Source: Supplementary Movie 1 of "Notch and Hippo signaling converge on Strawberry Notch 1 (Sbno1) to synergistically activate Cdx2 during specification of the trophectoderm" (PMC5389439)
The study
The authors delete exon 7 of Sbno1, which encodes part of a helicase-related protein, in mice. The deletion causes a frame-shift and a premature stop codon. They study what Sbno1 does in early embryos and in gene regulation.

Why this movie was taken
To follow the same living embryos over time in culture. Littermates from a cross between two Sbno1 heterozygous (Δ/+) parents were collected at the two-cell stage and cultured together in a drop of KSOM medium under mineral oil at 37 ºC, 5% CO2. It is a single field with several embryos in greyscale; no fluorescent marker is mentioned. In the first frame two embryos, one at the centre and one at the upper right, carry the printed label "mutant" (taken to be Sbno1 Δ/Δ). The others are unlabelled littermates; their individual genotypes are not given. The microscopy method, frame interval and scale are not stated, and no clock is visible in the first and last frames.

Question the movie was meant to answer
How do embryos without Sbno1 develop in culture from the two-cell stage, compared with their littermates?

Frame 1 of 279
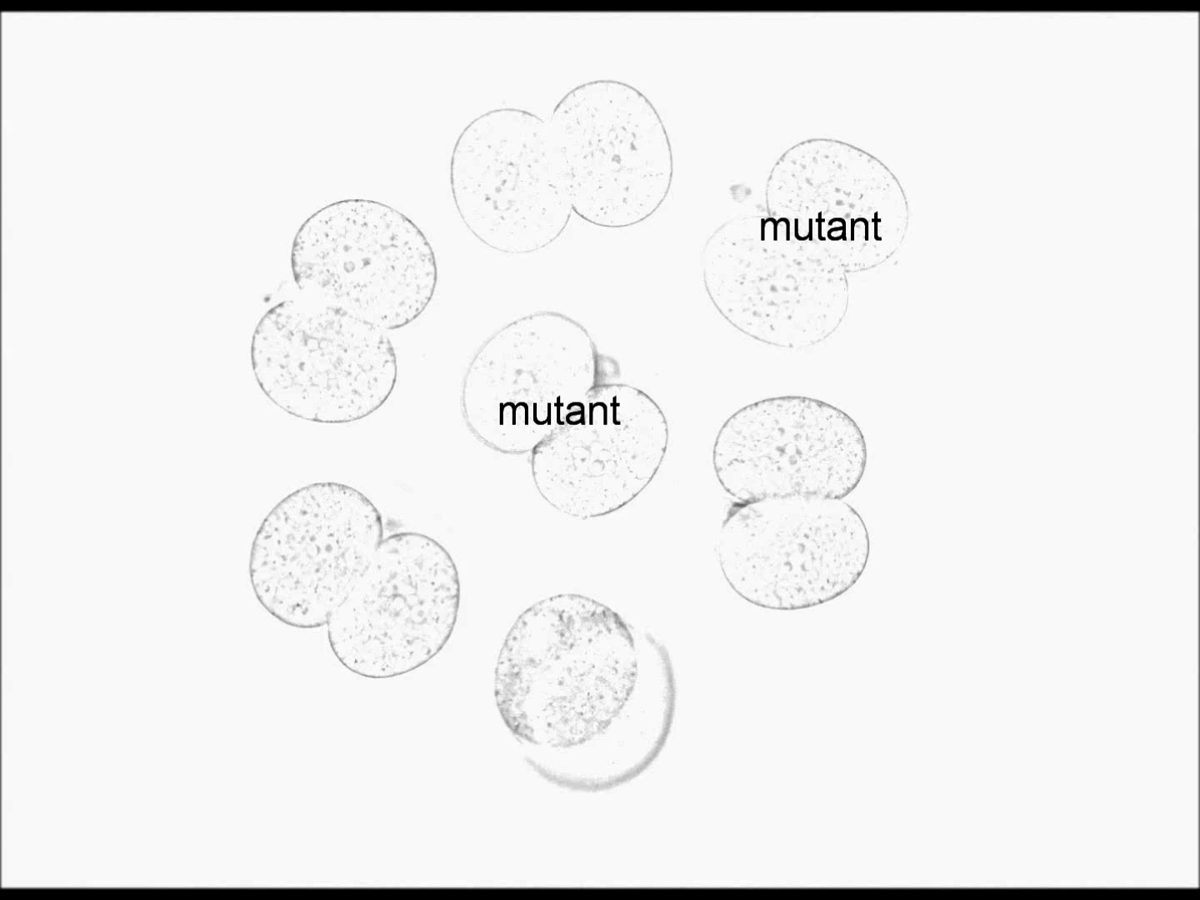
These are mouse embryos at the two-cell stage, when control passes from proteins and RNAs stored in the egg to the embryo's own genome. From other work, the blastomeres next divide to about eight cells, then flatten together (compaction) into a morula. Outer cells become trophectoderm, a sealed epithelium that pumps ions and draws water into a blastocoel, while inner cells form the inner cell mass. The experiment asks where along this path embryos lacking Sbno1 depart from littermates sharing the same drop. Because the mothers are Δ/+, the mutants probably inherited some Sbno1 from the egg, so an early defect could be masked.

Six of the seven embryos, including both mutants, have two rounded, similar-sized blastomeres meeting at a deep cleft, so their first cleavage looks complete and they have not compacted. Clustered dark spots in the middle of many blastomeres are probably nucleolar precursor bodies in interphase nuclei, and a small body at the cleft of the central mutant is probably a polar body. Nothing visible yet separates the mutants from the others. The seventh, at the bottom, shows one sharp, granular cell with a curved rim beside it, probably a second blastomere above or below the focal plane in an embryo seen nearly end-on. No zona pellucida shows around any other embryo at this contrast, so the rim is unlikely to be one, but an unfertilized or arrested egg cannot be excluded here.

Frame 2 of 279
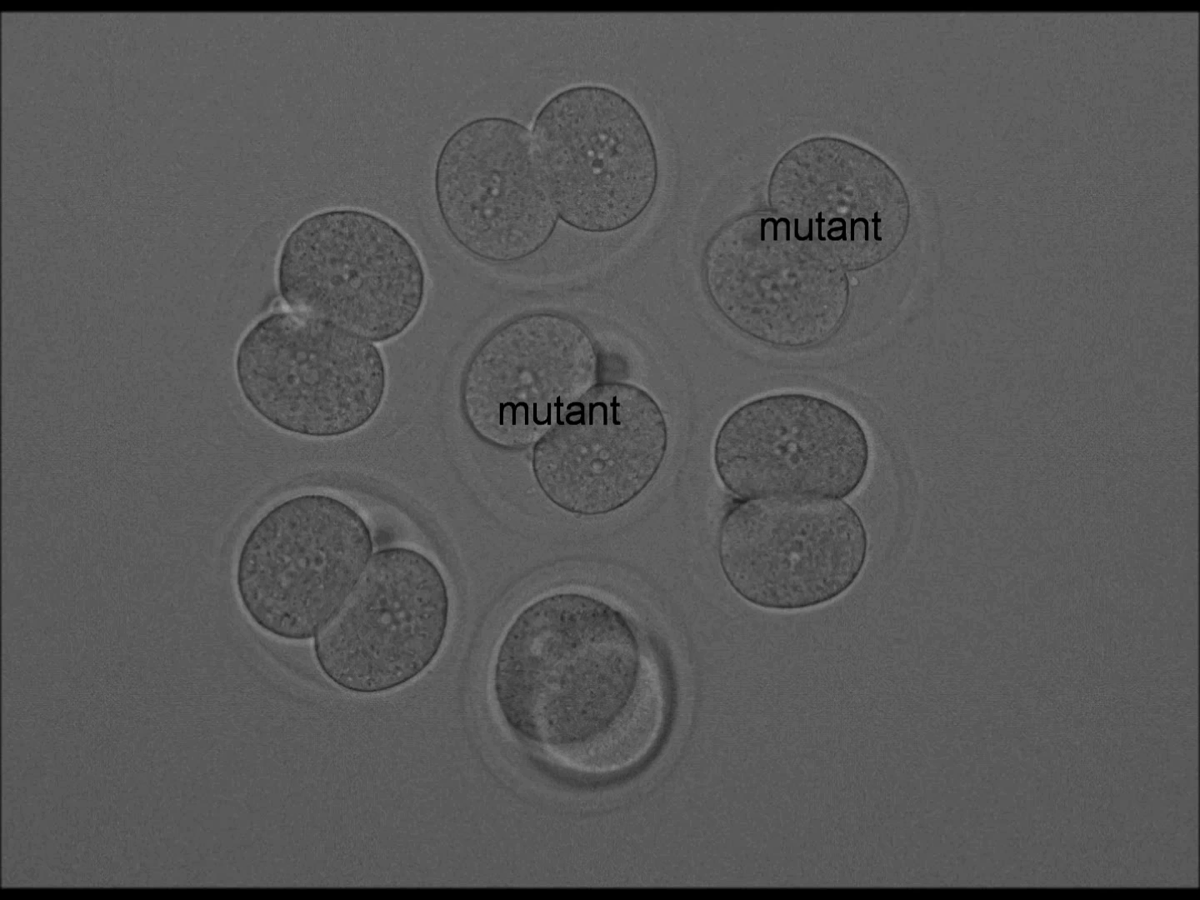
All six clearly two-celled embryos, including both mutants, remain in interphase: no blastomere has rounded up or started a cleavage furrow, and round nucleolar precursor bodies still sit in the middle of most cells, so those nuclei have not yet broken down for mitosis. The mutants still match their littermates. The much darker picture is an exposure or contrast change, not a change in the cells, but it brings out each embryo's zona pellucida, the glycoprotein shell that holds the blastomeres together before they adhere tightly.

The bottom embryo is probably two-celled as well. Its zona is the faint outer ring, and the curved rim lying inside it bounds a second rounded body, partly overlapped by the sharp cell, as expected of a sister blastomere at another depth in an embryo seen nearly end-on. A fragmented or lysed cell remains possible; a later division would help decide.

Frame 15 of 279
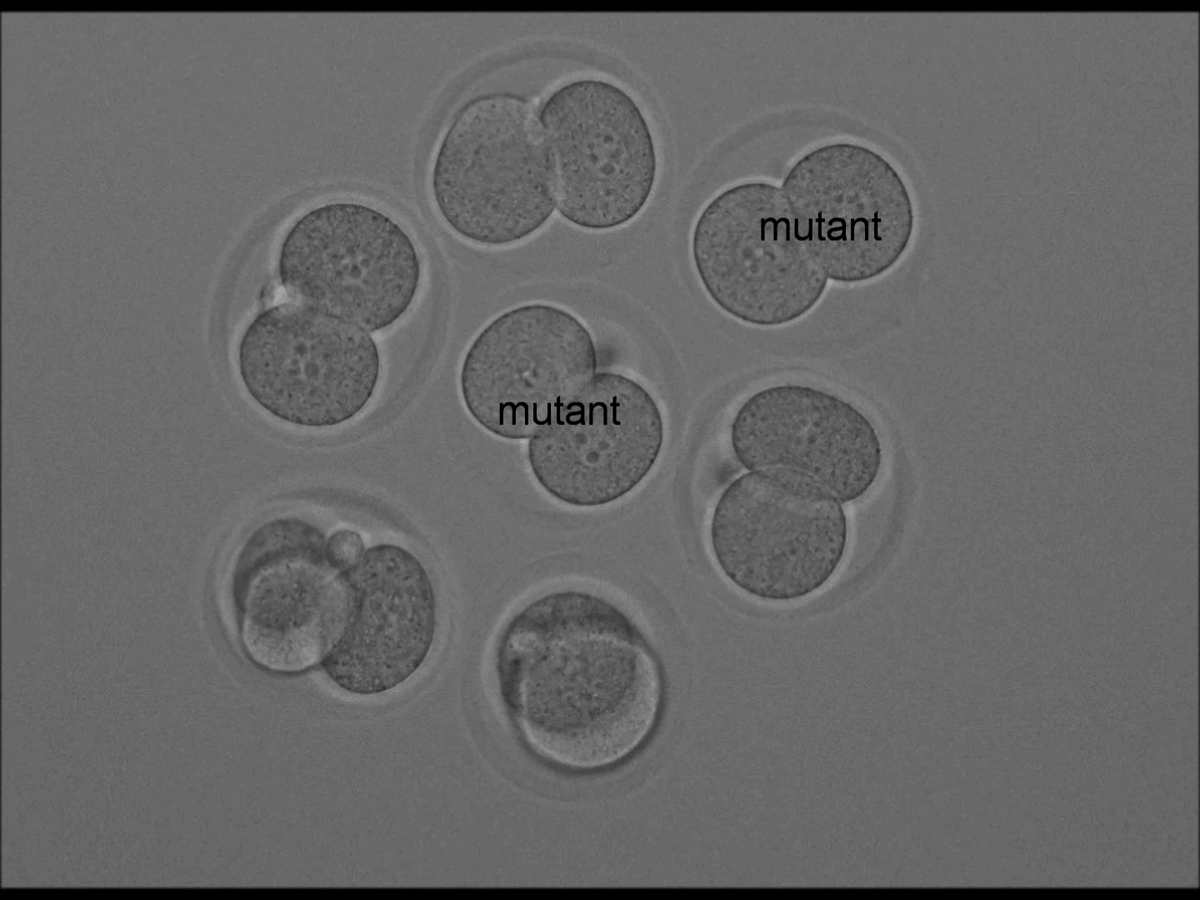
The second cleavage has begun, and it is asynchronous within an embryo. In the lower-left littermate, one blastomere lost its nucleolar precursor bodies and developed a pale, granule-poor centre, probably where the nuclear envelope had broken down and a spindle excluded organelles. It has now split into two smaller, overlapping daughters, while its sister remains undivided, leaving a transient three-cell embryo. From other work, such lags between sister blastomeres are normal in mouse.

One blastomere in each of two more littermates, the top one and the one at the right, has also lost its nucleolar bodies and become evenly granular, so both have probably entered mitosis. Both mutants are still two-celled, and nucleolar bodies remain visible in the central one, indicating interphase. The left littermate is equally late, so this is not yet evidence of a mutant delay.

The bottom embryo has not divided, but its two overlapping outlines still fit a two-cell embryo seen end-on.

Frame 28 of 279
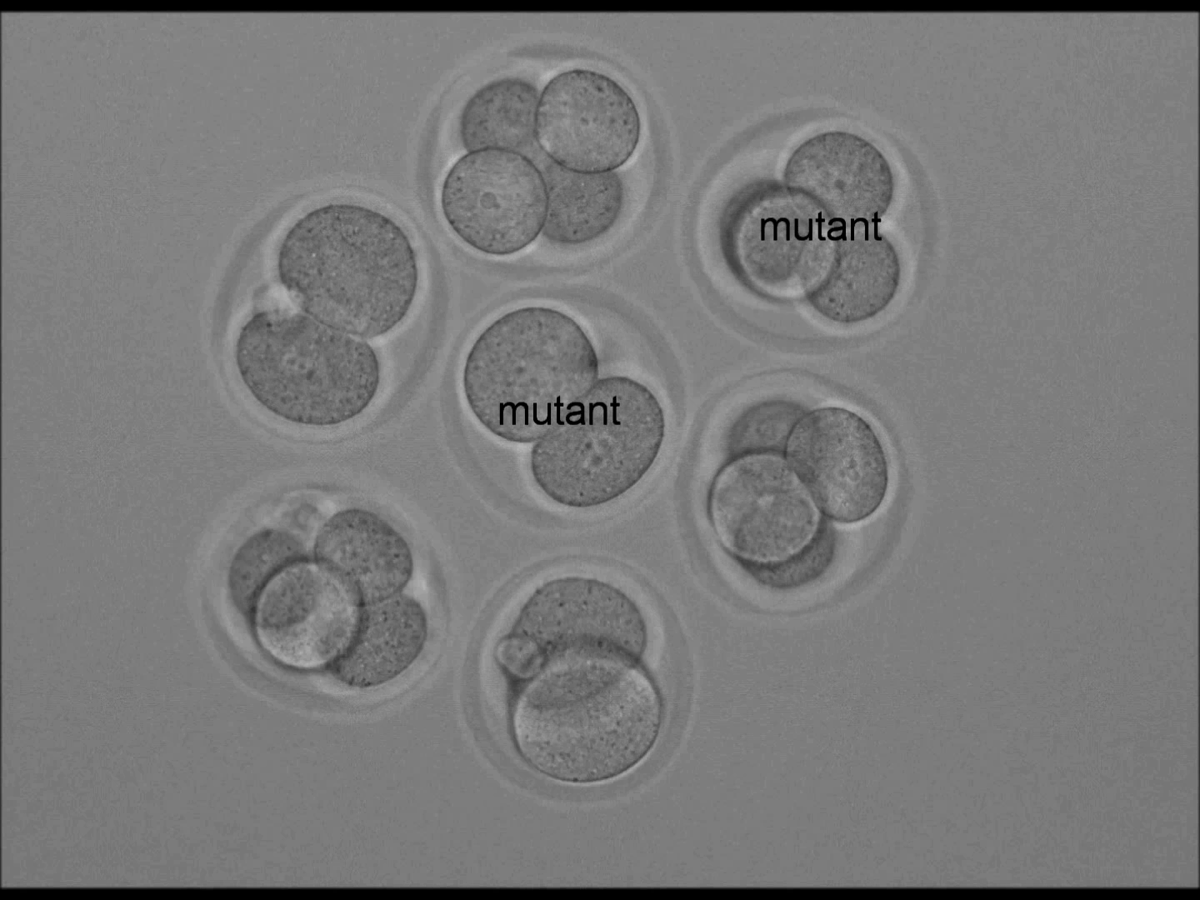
Most embryos have now completed the second cleavage, including one mutant, so zygotic Sbno1 is not essential for this division; Sbno1 inherited from the egg could still be covering for it. The top and right littermates and the upper-right mutant each passed briefly through three cells before reaching four, and the mutant's sisters divided only a few frames apart. The lower-left littermate's second blastomere lagged longest, so the mutant's timing falls within the littermate range. Daughters are smaller because cleavage partitions the cytoplasm without growth, and nuclear structures are visible again in several, indicating return to interphase.

The central mutant is still two-celled, but its upper blastomere has just lost its nucleolar bodies and is probably entering mitosis while its sister remains in interphase. The left littermate shows the same pattern, so lateness does not track with the mutant label here. The bottom embryo has turned within its zona, revealing two blastomeres and a probable polar body, which strongly supports the end-on two-cell reading.

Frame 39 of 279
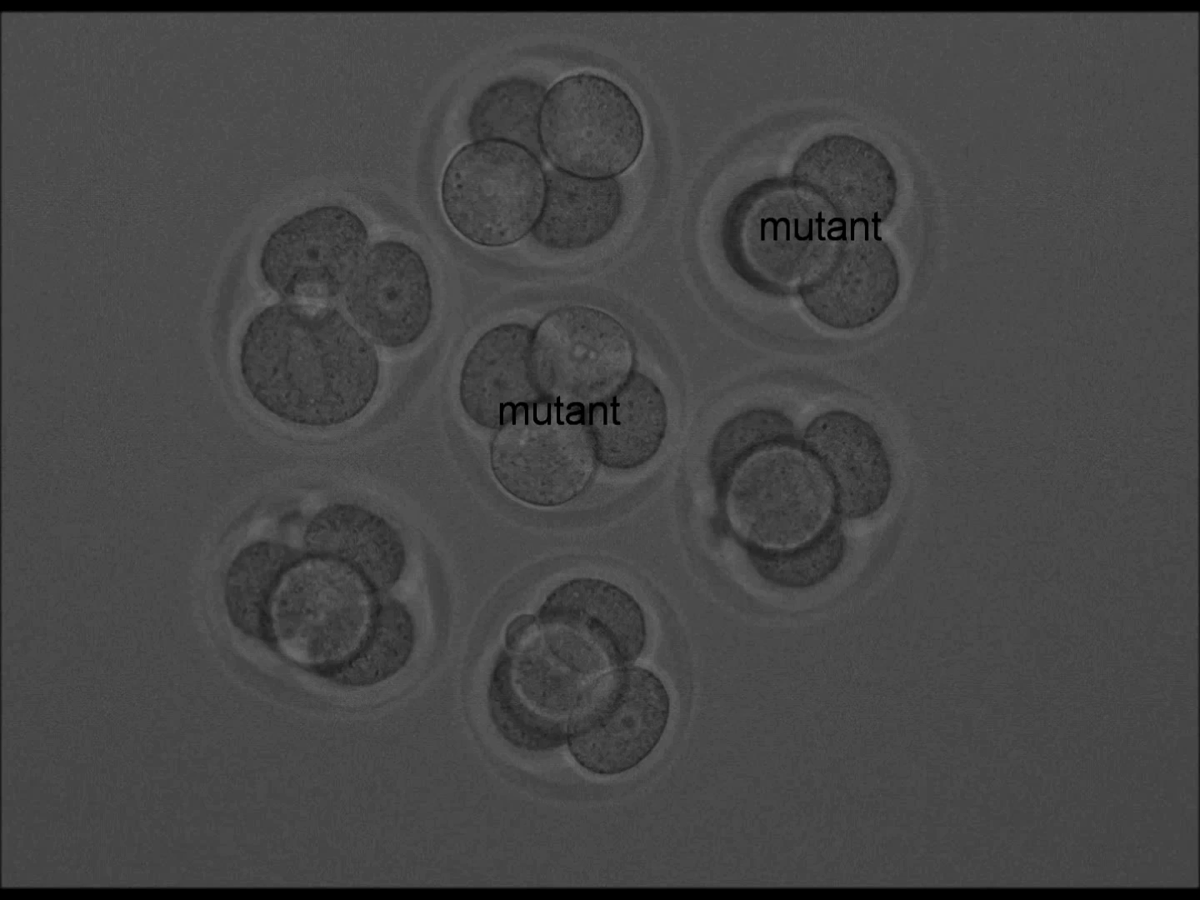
Both mutants have now completed the second cleavage, so neither shows a block at this step, and a littermate is the last to finish. In the central mutant, the upper blastomere elongated along its spindle axis and split. Its sister, which had meanwhile lost its nucleolar precursor bodies, followed a few frames later, giving four similar-sized, rounded cells. Nucleolar bodies are already back in one of the first-born daughters, so its nucleus has probably reassembled and the cell re-entered interphase. Genome segregation itself cannot be judged without a DNA marker.

The left littermate is still three-celled. Its upper blastomere divided before the central mutant's did, but its undivided sister now has a pale, granule-poor centre, probably a spindle region. The bottom embryo's two blastomeres divided almost together into four cells, confirming that it was a live two-cell embryo. The remaining embryos stay at four cells, with rounded, uncompacted blastomeres. Because Sbno1 from the egg may persist, normal division here does not show that later stages can do without it.

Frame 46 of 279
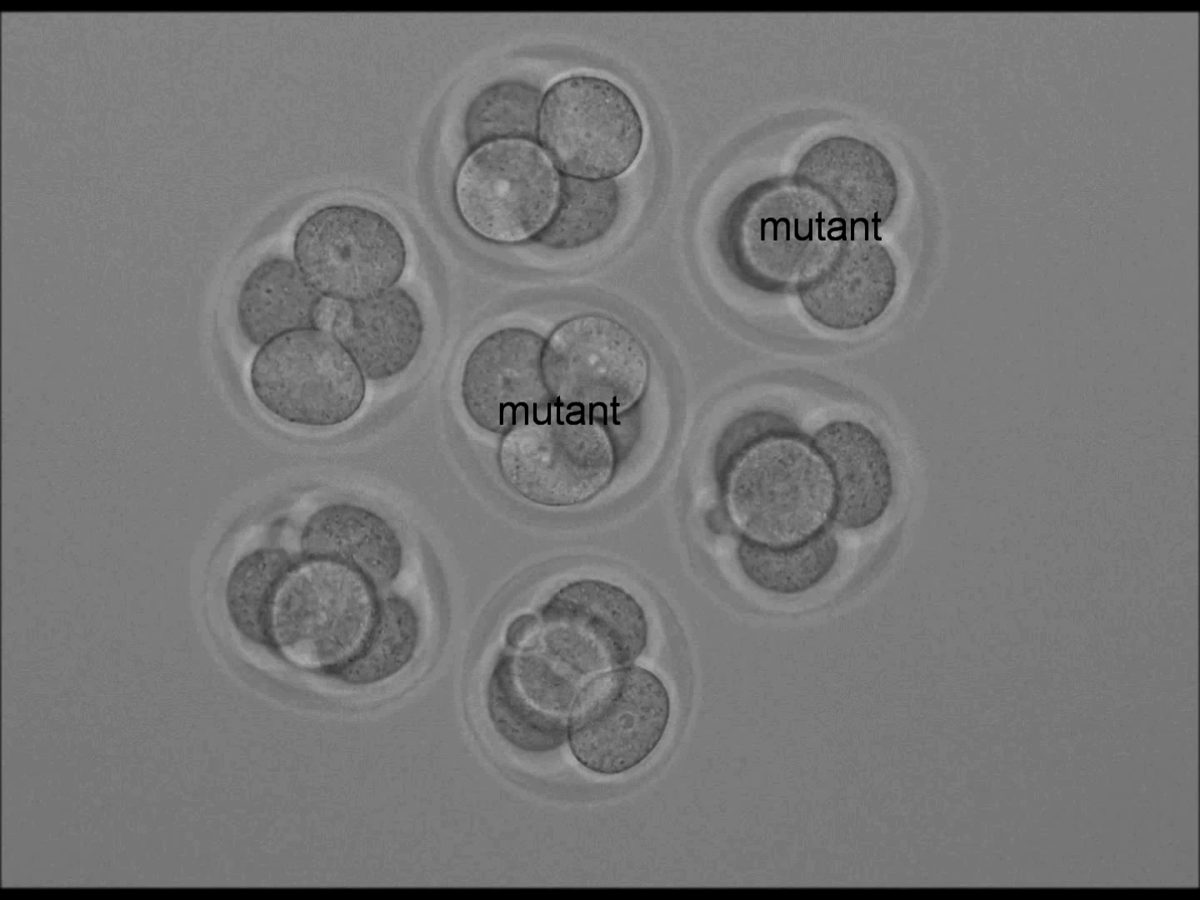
All seven embryos are now at the four-cell stage, so the whole drop has finished the second cleavage and the last to get there was a littermate, not a mutant. In the left littermate, the undivided blastomere with the pale centre split within a single frame interval. This supports reading that centre as a spindle region. Its four cells now surround a small body, probably a polar body. The bottom blastomere, probably one of the new daughters, first lacked nucleolar precursor bodies and showed one about three frames later, consistent with its nucleus reassembling.

In the central mutant, nucleolar bodies are visible in both upper-right and lower cells, consistent with interphase. One blastomere has slipped further beneath its neighbours, probably because the cells adhere only loosely and are settling into a more compact, tetrahedral packing inside the zona. The other embryos barely change. No blastomere has begun the third cleavage and none has compacted, so the mutants remain indistinguishable from their littermates.

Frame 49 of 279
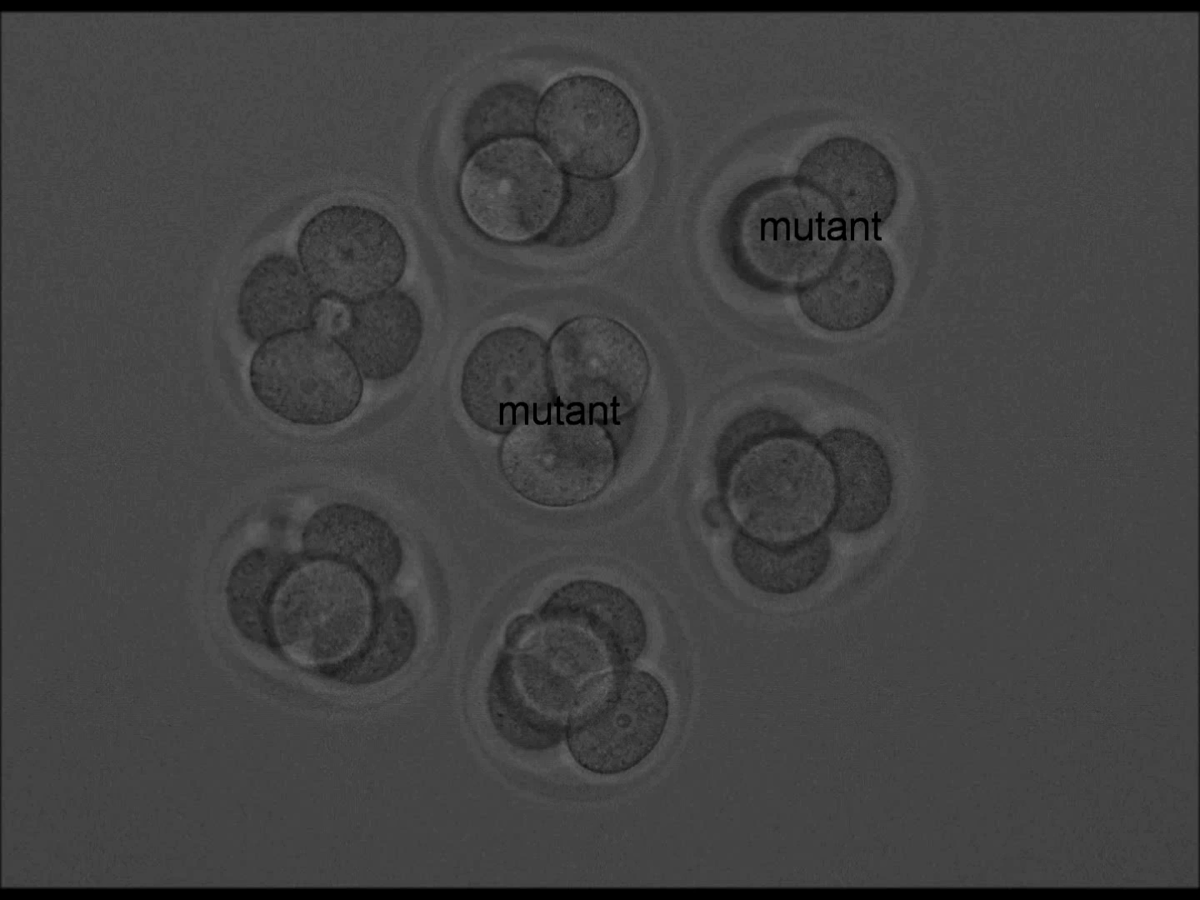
All seven embryos are holding at the four-cell stage in interphase. No blastomere in either mutant or any littermate rounds up or forms a furrow. Nucleolar precursor bodies can be seen in at least three cells of the central mutant and two of the upper-right mutant, as well as in several littermates, so nuclei have re-formed after the second cleavage in both groups. The youngest daughter in the left littermate now shows one more clearly, which fits its recent exit from mitosis.

From other work, this is when blastomeres replicate their DNA and transcribe their own genome before the third cleavage, none of which is visible here without a marker. The cells only settle against one another: in the central mutant the two upper blastomeres, which had overlapped in depth, come to meet along a straighter boundary while their free surfaces stay rounded, as expected while adhesion is still loose. A quiet interval shared by all embryos gives no sign of a mutant-specific defect; the third cleavage will be a better test.

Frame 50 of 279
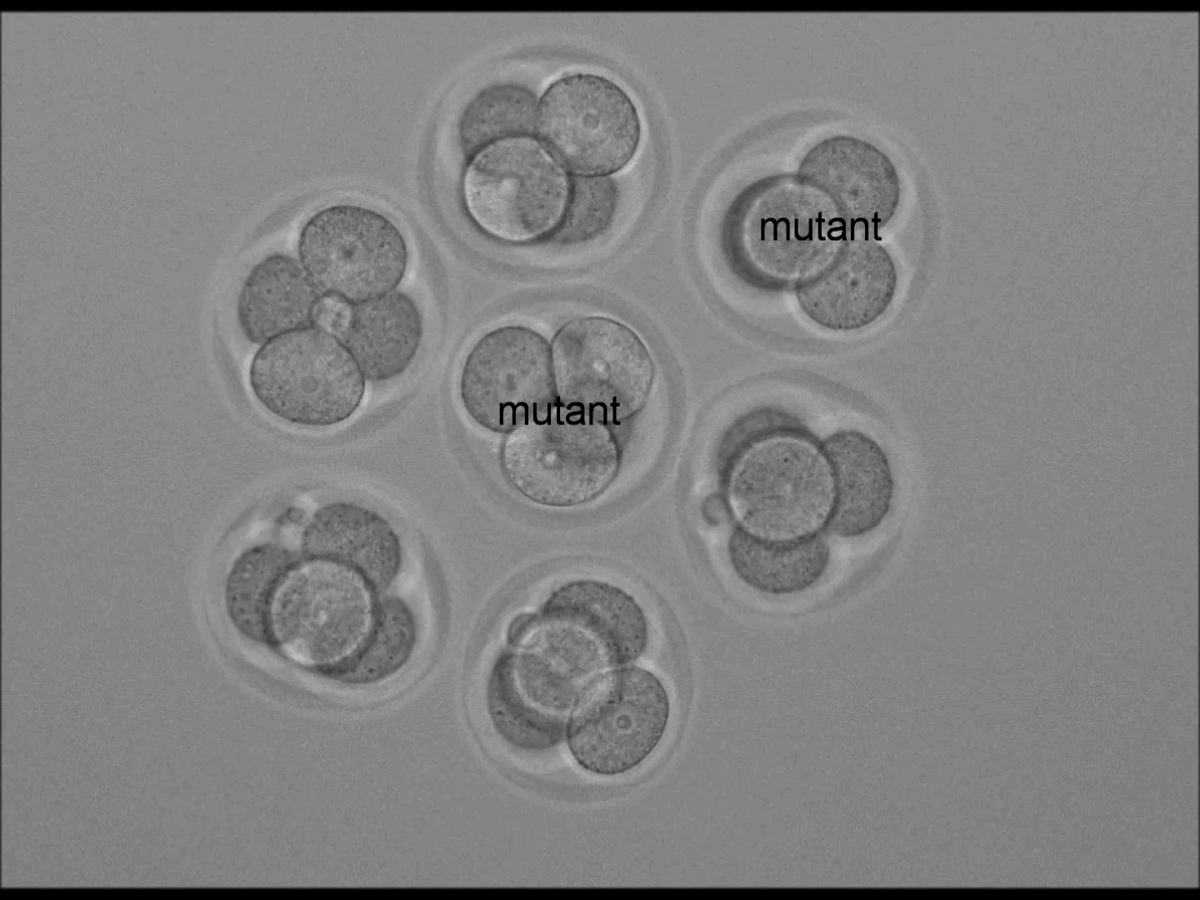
All seven embryos stay in four-cell interphase, with no division or compaction between these neighbouring frames; the brighter picture is an exposure change, not a response by the cells. Nucleolar precursor bodies persist in the same blastomeres, including three in the central mutant and two in the upper-right mutant, so those nuclei remain intact and have not entered the third mitosis.

The central mutant's two upper blastomeres still meet along a fairly straight boundary. Their free surfaces stay rounded with a cleft between them, so this is probably ordinary pressing together of loosely adherent cells, not compaction, which from other work comes at about the eight-cell stage through E-cadherin adhesion and cortical tension. So short a steady interval says nothing new about Sbno1.

